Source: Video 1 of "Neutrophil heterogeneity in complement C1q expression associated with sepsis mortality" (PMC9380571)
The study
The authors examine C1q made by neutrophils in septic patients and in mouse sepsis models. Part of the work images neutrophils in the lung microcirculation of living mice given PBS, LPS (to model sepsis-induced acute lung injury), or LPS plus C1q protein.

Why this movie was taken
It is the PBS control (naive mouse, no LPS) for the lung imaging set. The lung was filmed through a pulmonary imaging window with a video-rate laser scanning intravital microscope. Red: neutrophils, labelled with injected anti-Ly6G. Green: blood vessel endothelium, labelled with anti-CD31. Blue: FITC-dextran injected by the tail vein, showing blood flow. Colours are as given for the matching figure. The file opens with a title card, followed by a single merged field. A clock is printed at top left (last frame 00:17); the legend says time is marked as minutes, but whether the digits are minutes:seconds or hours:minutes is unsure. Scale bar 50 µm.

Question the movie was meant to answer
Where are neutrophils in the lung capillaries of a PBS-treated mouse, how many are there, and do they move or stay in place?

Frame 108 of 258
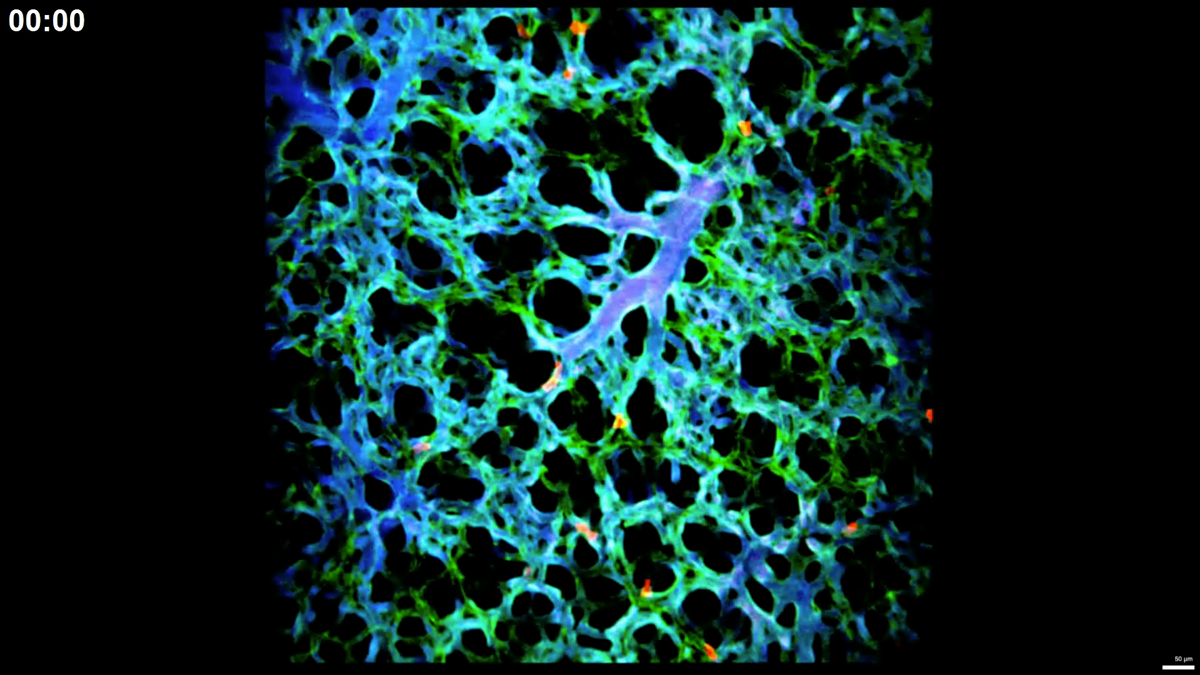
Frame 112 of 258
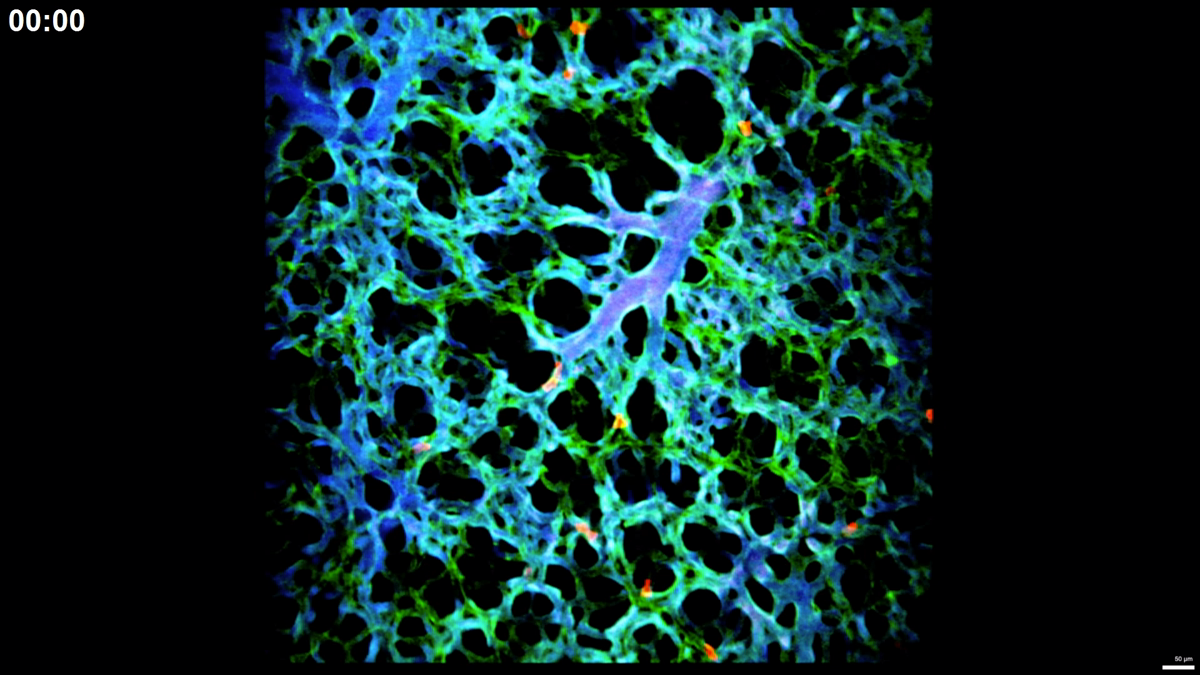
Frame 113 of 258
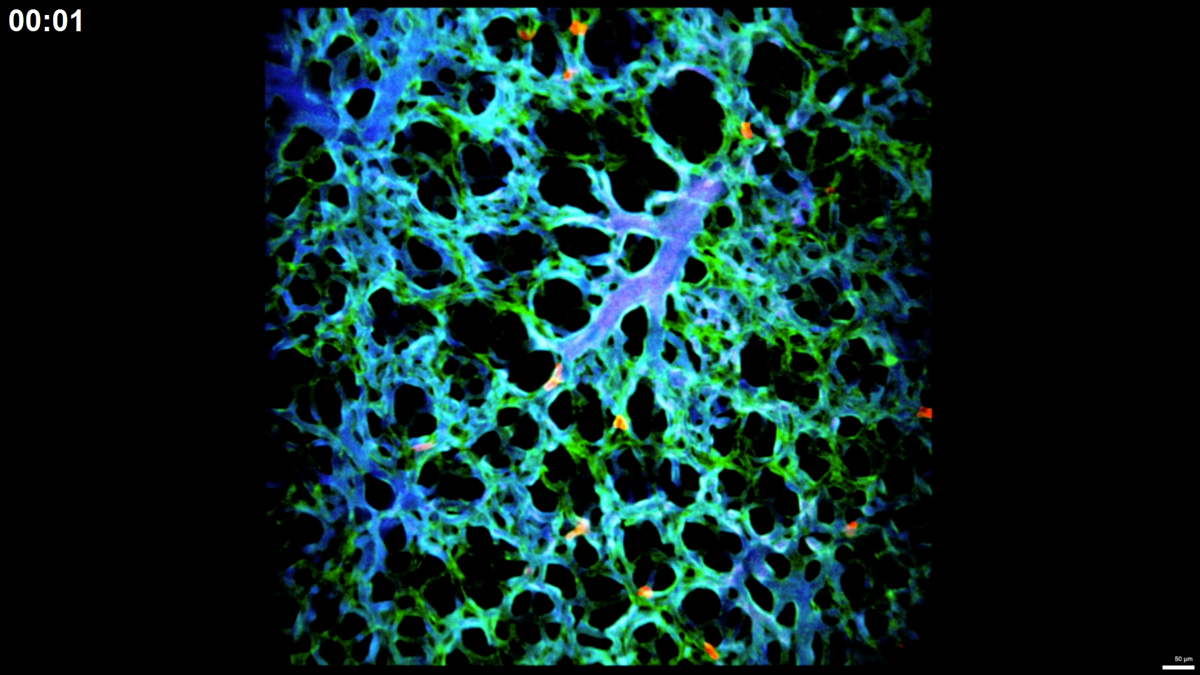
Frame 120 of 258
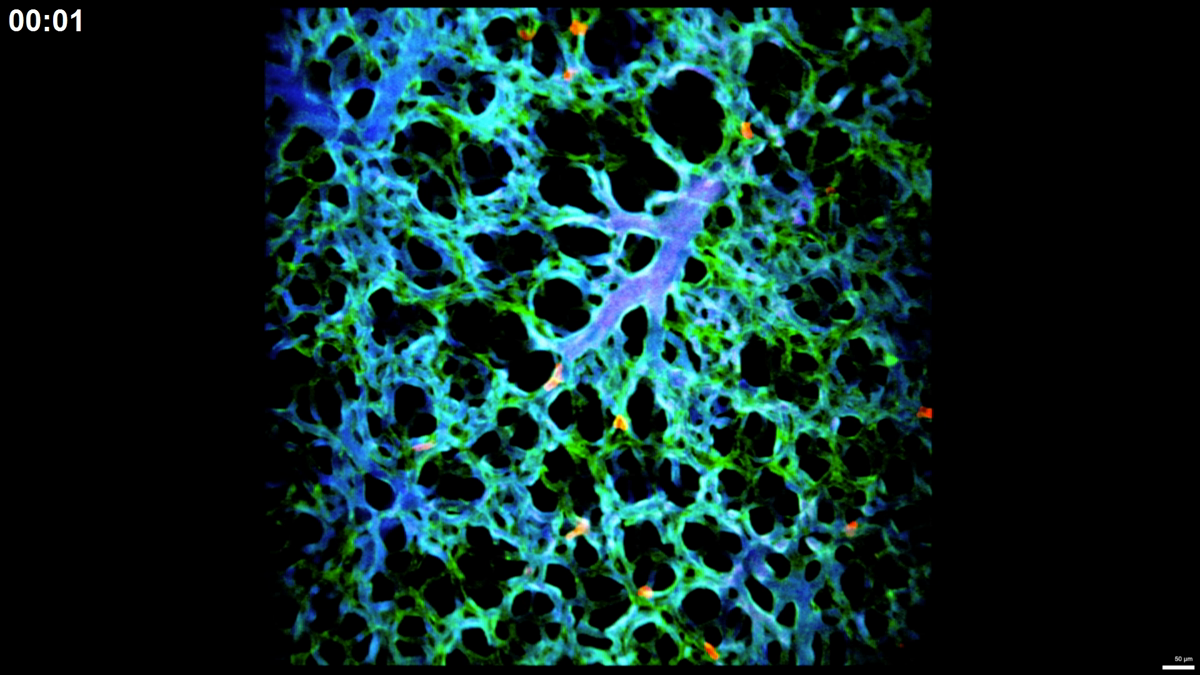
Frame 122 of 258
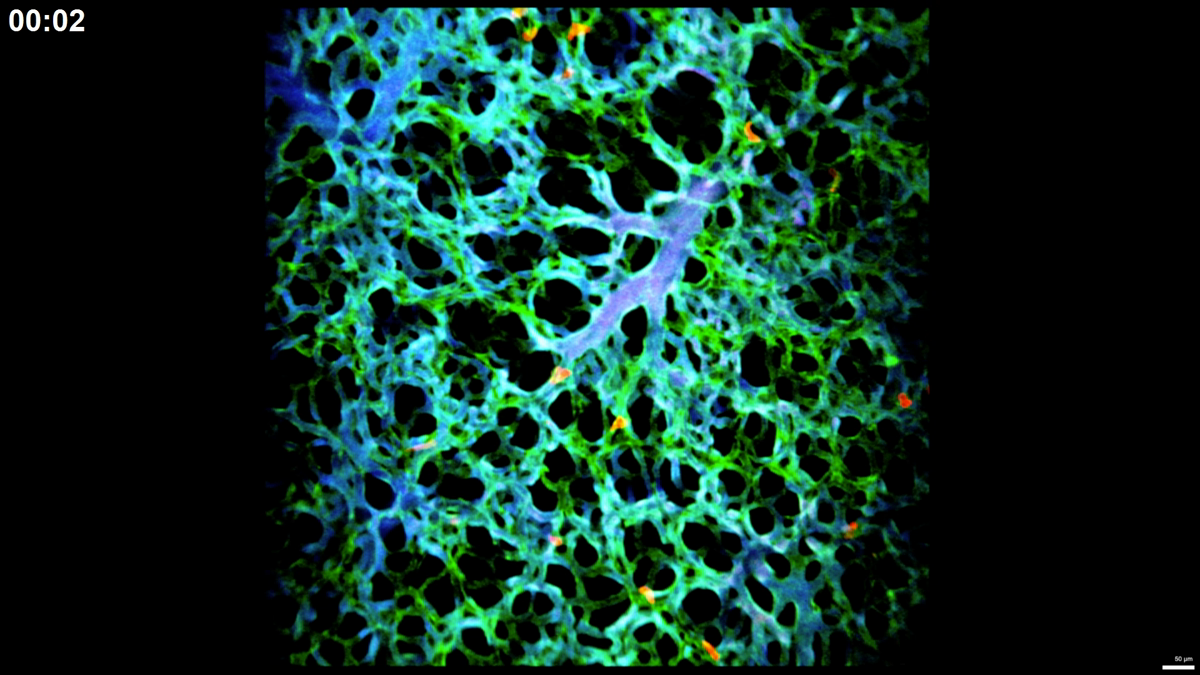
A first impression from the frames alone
Neutrophils accumulate about threefold in a PBS control, mostly in the second half. Seen: Ly6G signals go from about a dozen at 00:00 to under 20 at 00:07, about 20 at 00:09, about 30 at 00:12, mid-30s at 00:14-00:16 and around 40 at 00:17. The rise is late rather than steady and has not levelled off at the end. Known: a marginated pool exists in healthy lung, but a baseline should be roughly stable over a short recording. Inference: the window, suction, laser or anti-Ly6G may recruit or retain cells. If so, part of the signal in the companion LPS and C1q clips could depend on when imaging started. Small depth or brightness changes could raise the count, so the cause is open.

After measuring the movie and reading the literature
Neutrophils build up in one untreated lung field
In the one filmed field of an untreated control mouse, labelled white blood cells visible in the lung's small vessels rose from 12 to 38 in 17 minutes while the air spaces appeared to shrink; why they built up was not tested.

What cannot be tested comes first: there is one PBS field, in projection, with no z-stack, windowless lung or unilluminated area. The rise can be measured; its cause cannot.

The reader said neutrophils rise about threefold, mostly late. In this field that is right. The clip holds 18 images, one per minute. Ly6G objects number 11-15 up to minute 8, 18-19 at minutes 9-11, then 25 to 38 without a plateau; four thresholds give 2.8 to 3.2-fold. A cruder red measure failed at low thresholds because vessels bleed into red; at its highest it gave 27 to 41.

Brightness does not explain it: dim late images hold 25-31 cells and brighter early ones 13-15. Change of imaged tissue explains some. Airspace falls from 33% to 21% at a fixed threshold, and tissue rises 23%, or 13% with a brightness-relative threshold. Per tissue area the rise is 2.6-fold. In patches matching from minute 9, cells go from 11 to 27, and 22 of 27 new cells lie in well-matched patches. Measured from minute 0, only 8 of 31 do. So the late rise is the secure part; the full threefold includes newly imaged tissue, and a depth shift is not excluded.

Arrivals and losses both increase, but 52 of 110 tracks last one image, so transit and threshold flicker are mixed.

The most likely cause is the preparation; a review warns that suction windows may stimulate inflammation. Air loss is a weaker idea: new cells lie where air was lost at minute 17, but at minute 15 the link is not clear once the main cluster is removed. Other movies are mixed: LPS 124 to 182; four segments of movie 3, three up and one down; LPS+C1q 42 to 31. Imaging alone therefore does not always cause a rise.

Figure 4G appears to show this field and plots one count per field; I found no time course in text or supplement. The LPS difference is larger than this drift, so the paper's ordering stands. The nearest opened paper counts neutrophils for an hour after window insertion. What remains new is a fast rise in a single control field: an unreported instability of an expected kind. Repeated z-stack counts in several PBS mice with inflation monitored would settle it.

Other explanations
Likelihoods overlap; causes may combine.
1) More tissue or another depth entering view as the lung deflates. For: tissue +13 to +23% depending on threshold; poor match from minute 0 (8 of 31). Against: 2.6x per tissue area; 11 to 27 in patches matched from minute 9. As contributor very likely; as sole cause about 15%; needs z-stacks.
2) Display gain or bleed-through. For: brightness fluctuates. Against: dim late images hold more cells than bright early ones; all four thresholds agree. As sole cause about 3%.
3) Progressive anti-Ly6G labelling. For: injection timing is not given. Against: median peak does not rise (234 to about 220), and cells come and go. Later labelling of circulating cells not excluded. About 10%.
4) Recruitment by antibody, dextran or laser. For: not separable from the window here. Against: LPS+C1q did not rise under the same labels. No unilluminated field. About 15% as dominant cause.
5) Chance fluctuation or systemic change in circulating neutrophils. For: one field, one mouse. Against chance: sustained rise from minute 9 in several parts of the field. A systemic change is untested. About 15%.

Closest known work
Nearest: PMC11615809 (opened). Mouse lung intravital microscopy with anti-Ly6G, counted from window insertion for 1 h. Vehicle control 2.37 per 10^4 µm² at 60 min; particles plus anti-LFA-1 gave 1.31 at 0 to 2.21 at 60 min, called comparable to control baseline. Same: method, label, repeated counts. Differs: 1.7x in 60 min in that treated group; the vehicle value at 0 min is not in the passages read and its figure was not viewed.
PMC7145899 (opened): review; suction windows may injure the lung surface and stimulate inflammation, and capillaries hold neutrophils by deformation limits. No PBS time course in the passages read.
PMC12077900 (opened): capillary neutrophil retention within minutes of kidney injury, against sham. Differs: a real insult.
PMC6718468 (opened): heating a vacuum window speeds neutrophils; no lung accumulation in passages read.
PMC4480346, PMC4172813 (search openings only): atelectasis and inflammation in ventilated rats.
Left as new: only the size and speed (12 to 38 in 17 min) in one PBS field, and its uncertain coincidence with air loss. The authors' reference 28 was not read.

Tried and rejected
A check printed nothing and was rerun. A local-median red measure was swamped by vessel bleed-through: at its lower thresholds counts did not rise (184 to 178 at T=50; 122 to 109 at T=70; 66 to 75 at T=90), and at T=120 they rose 27 to 41. It was replaced by green/blue-corrected red, checked on overlays; the result depends on that correction. Splices: only held frames. Single aggregate as sole cause: rejected (12 to 32 without it). Early airspace loss predicting later cells: holds at minute 17, fails at minute 15 without the cluster. Airspace in movie 4 was read for its first 8 images only (0.18-0.235; output cut), so its stability over the whole clip is not shown. Density not used: the 31-px, 50-µm bar seems inconsistent with the figure's bar. Corrected from my first draft: the movie 3 segment counts, the turnover ranges and the movie 4 airspace claim.

